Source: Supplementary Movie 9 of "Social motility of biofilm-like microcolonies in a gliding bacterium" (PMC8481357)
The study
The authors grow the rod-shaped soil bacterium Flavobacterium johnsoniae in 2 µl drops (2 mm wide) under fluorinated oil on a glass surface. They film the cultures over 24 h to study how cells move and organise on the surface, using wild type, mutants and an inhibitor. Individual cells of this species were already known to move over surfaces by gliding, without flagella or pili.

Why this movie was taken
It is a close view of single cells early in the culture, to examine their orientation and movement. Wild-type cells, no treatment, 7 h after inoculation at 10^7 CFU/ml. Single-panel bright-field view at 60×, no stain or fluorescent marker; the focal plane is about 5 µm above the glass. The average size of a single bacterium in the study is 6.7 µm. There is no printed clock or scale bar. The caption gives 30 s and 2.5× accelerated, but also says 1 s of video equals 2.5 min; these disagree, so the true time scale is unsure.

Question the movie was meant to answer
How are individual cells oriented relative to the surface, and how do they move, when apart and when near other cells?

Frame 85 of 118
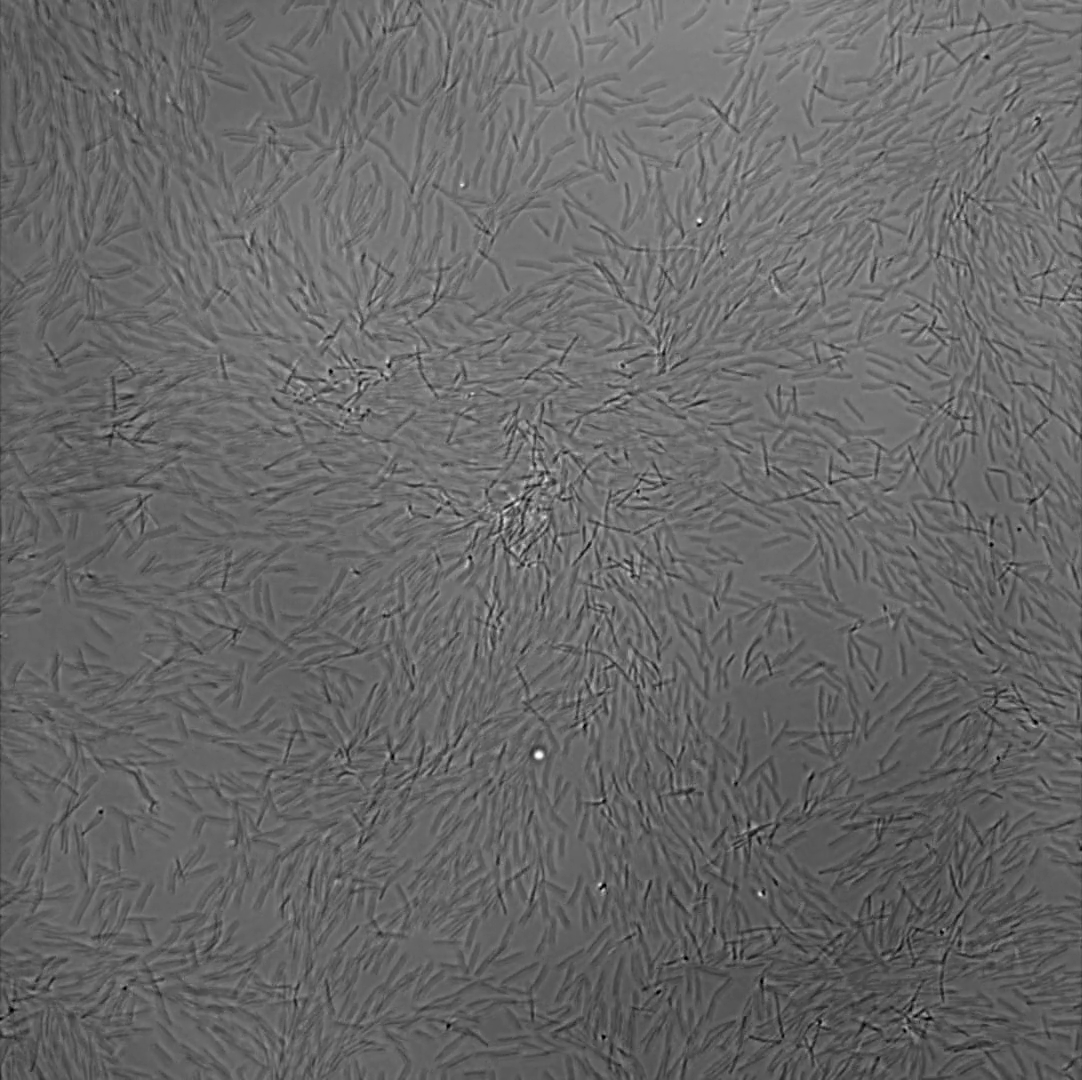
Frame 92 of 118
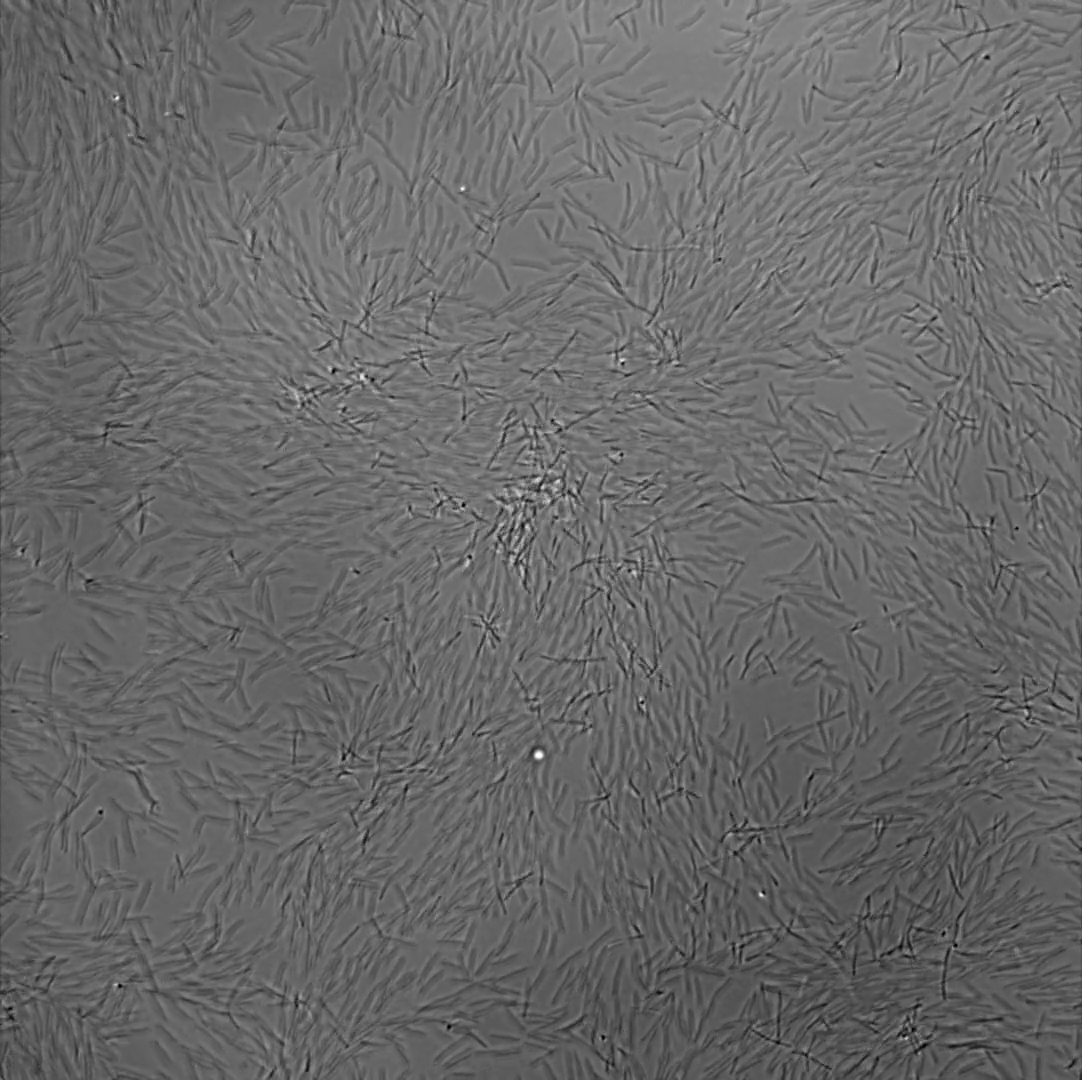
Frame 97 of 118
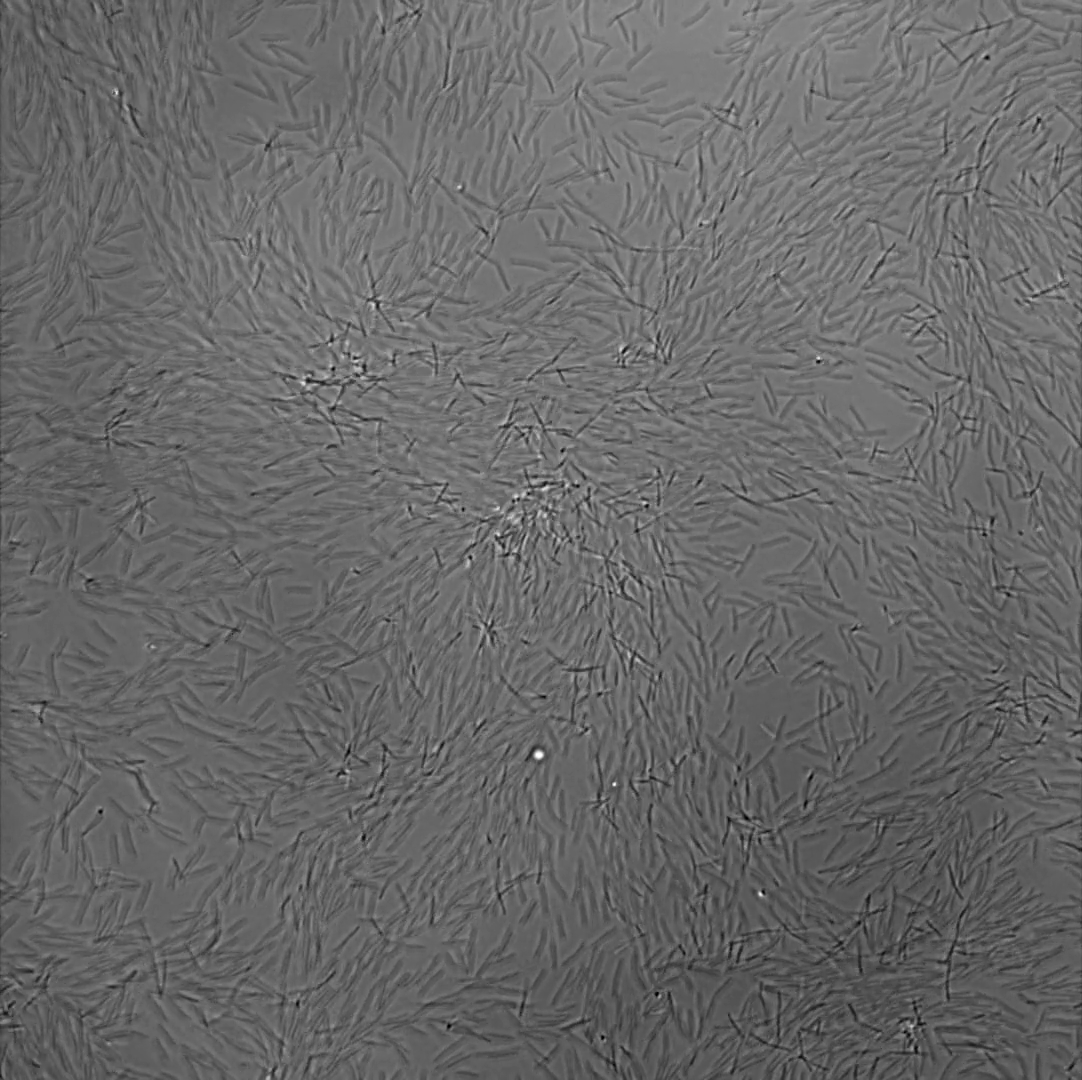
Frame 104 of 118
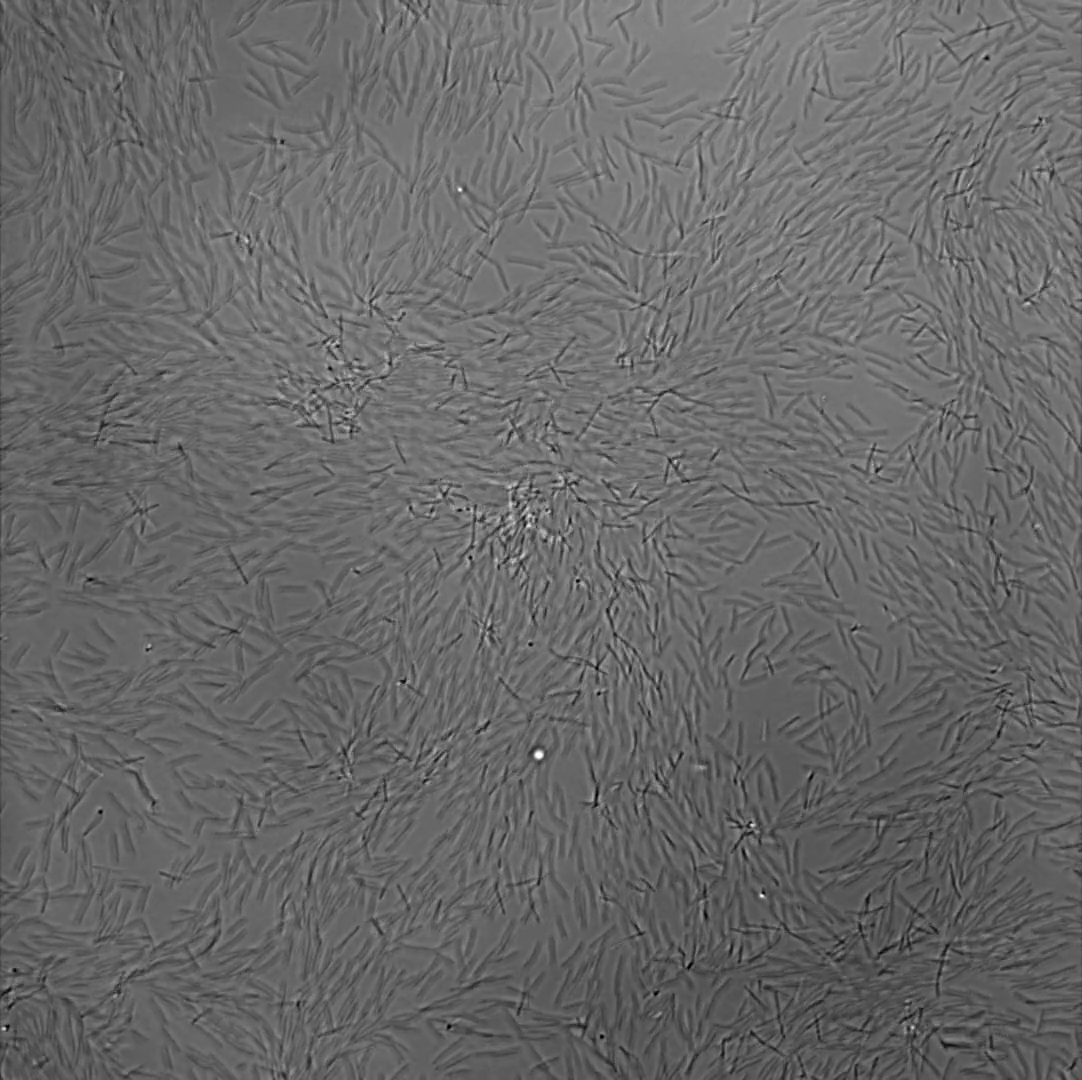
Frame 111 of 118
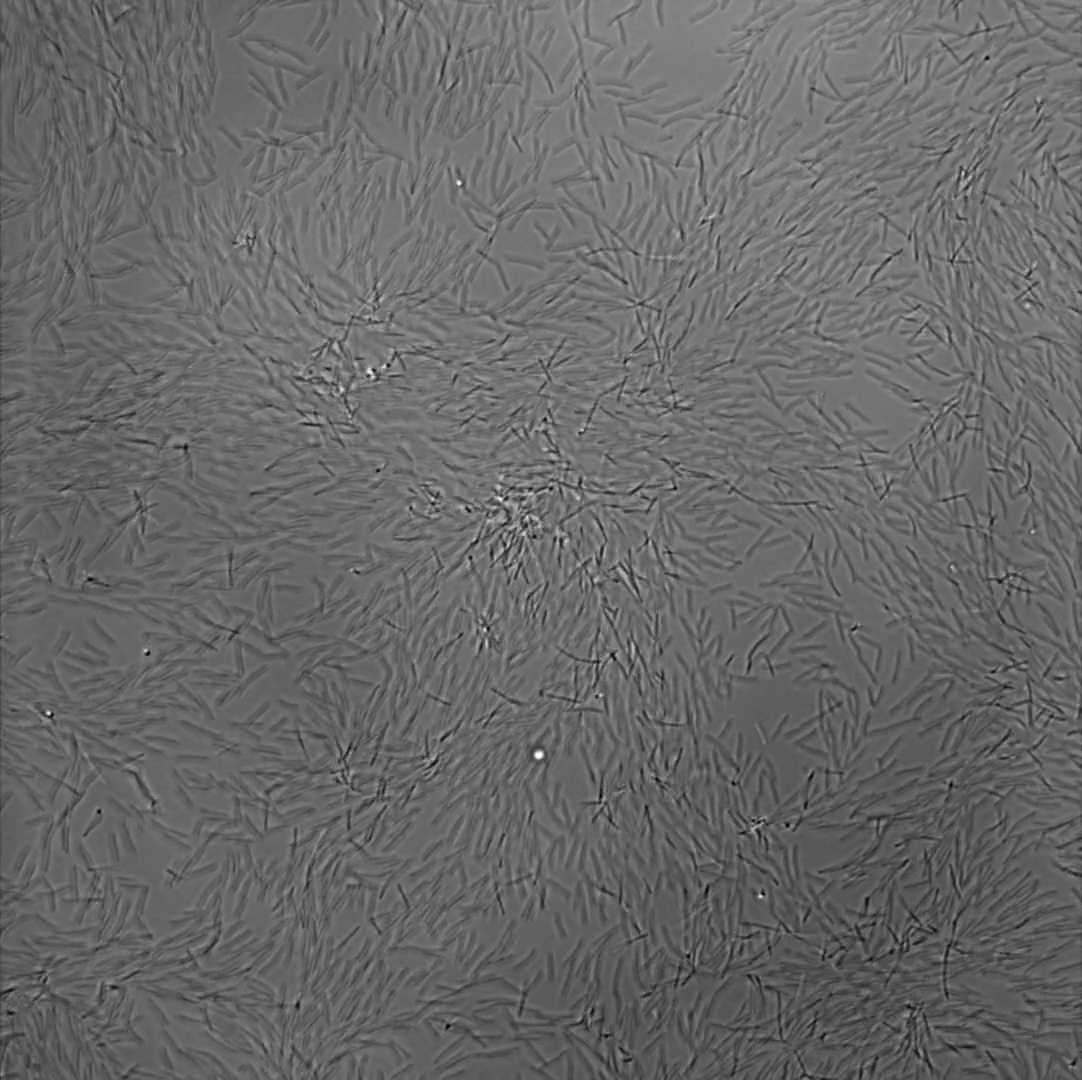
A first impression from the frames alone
One lone cell swings about a fixed point, rocks through end-on and then tips back down. Frames: a short raised rod stays at one site, becomes a compact spot, sweeps its heading by about 90 degrees, alternates between spot and short rod leaning different ways, and ends as a fainter rod along its flat neighbours. Inference: this is the cleanest one-cell case of pole-anchored pivoting, with no tangle needed. A focus change alone would not alter heading. Known: cells tethered through SprB can rotate, so the gliding motor could drive the swing, but sustained rotation in one direction was not seen.

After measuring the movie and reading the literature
A single tilted bacterium rocks about one end
One gliding bacterium, probably held near one end, tips up, sweeps its free end about in jerks and several times points straight at the viewer; the source paper already describes this behaviour, draws it for a lone cell and cites this movie for it.

The causal tests cannot be run: there is no motor-mutant or inhibitor movie at 60x, no z-stack and no trusted clock. What follows is one cell in one movie.

The event is real. Right of a small star of cells, one dark rod stands out above blurred flat cells. Exactly one raised object occupies the site in 27 of 27 frames, 80-106. It shortens, swings upward, becomes a spot at frame 90, leans to the lower left, sweeps through left to up by 99, alternates between spot and rod, then returns to the lower left at 106. Five of 22 frames are end-on spots. Drift and focus change do not explain it.

Is it pivoting about one end? The nearer ends cluster around one point better than random bearings would (3.36 against 5.20 px; 0 of 300 shuffles as low). But the foot shifts by about 10 px, roughly 2 um, so the anchor is loose or moves. The ending is also unclear: a raised end persists nearby after 107. The cell is outside the tangle but stands on a carpet of flat neighbours.

Is the swing active? At 0.25 s per frame, 13 of 21 free-end steps exceed the passive 99.9th percentile, and no simulated passive rod moved as much. At about 4 s per frame or longer, passive motion would suffice. Gliding speed favours the short interval, although its tracker limits large steps. Unlinked rod matching, 63% after one frame falling smoothly to 20% after ten, also suits it. Active motion is favoured, not shown; the gliding motor as cause is untested. Small steps in 6 of 11 rod-to-rod pairs argue against steady rotation at the 1.3 Hz reported for antibody-tethered cells, but faster bursts would be aliased.

Repeats are weak: no clear multi-way rocking among 6 sites viewed in Movie 10, with two rod-to-spot changes, and one suggestive case among 7 further sites in Movie 9. The detector that chose these sites caught the target in only 1 of its 5 spot frames, so it gives no prevalence.

The paper already has this. It describes spinning about a tethered pole, with cells seen as rods of changing length or as round, and Fig. 2a, labelled with this movie, draws a pinwheeling cell standing apart. Only the detailed track of one reversing cell remains, and it is of low interest without faster imaging.

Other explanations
1. Passive Brownian swing of a tethered rod, about 15%: rejected at 0.25 s per frame, not at about 4 s or longer; the timing evidence favours the short interval.
2. Several cells using the site in turn, about 10%: against, one object in 27 of 27 frames; for, the 8-11 px jumps at 88-91 and no label to prove identity.
3. Re-anchoring, or lifting and pushing by flat neighbours, about 15%, overlapping with the best reading: for, two foot positions and a dense carpet of flat cells.
4. Steady rotation throughout: unlikely. At 1.3 Hz and 0.25 s the step would be about 117 degrees, yet 6 of 11 rod-to-rod steps are 8 degrees or less. Bursts cannot be excluded, since about 4 frames/s aliases motion near 2 Hz and spot frames carry no usable bearing.
5. Focus, drift or compression artefact, under 2%.

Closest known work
Nearest, opened: PMC8481357 (source): same movie, same behaviour, same reading of rods and round cells. Left as new: only the frame-by-frame track of one cell, with reversing sweeps and a shifting foot. PMC12239597 (opened): sheared cells of the same species tethered by anti-SprB rotate at a mean 1.3 Hz, mostly counterclockwise; artificial tether, sustained rotation. PMC9870892 (opened): gliding cells roll about their long axis and it cites rotation of anti-SprB tethered cells; no pole-up pivoting in the passages read. PMC8986121 (opened): proton-powered motors; no pivoting in the passages read. The original pinwheel and rotary-motor reports were not found in the open collection.

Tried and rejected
Spot-to-rod detector: it caught the target in only 1 of its 5 spot frames (frame 101), and viewed hits were mostly crossings or tangles, so its 126 and 43 sites are not prevalence, and its silence is not evidence of absence. Spot-clustering survey: mixed stationary specks with cells and also caught only 1 of 5 target spots in this event. A second candidate near (612,793) did not match the described sequence. Locating the white dot for drift failed; phase correlation was used instead. The tracked speed is partly circular because of its 10 px cut-off, so an unlinked match test was added.

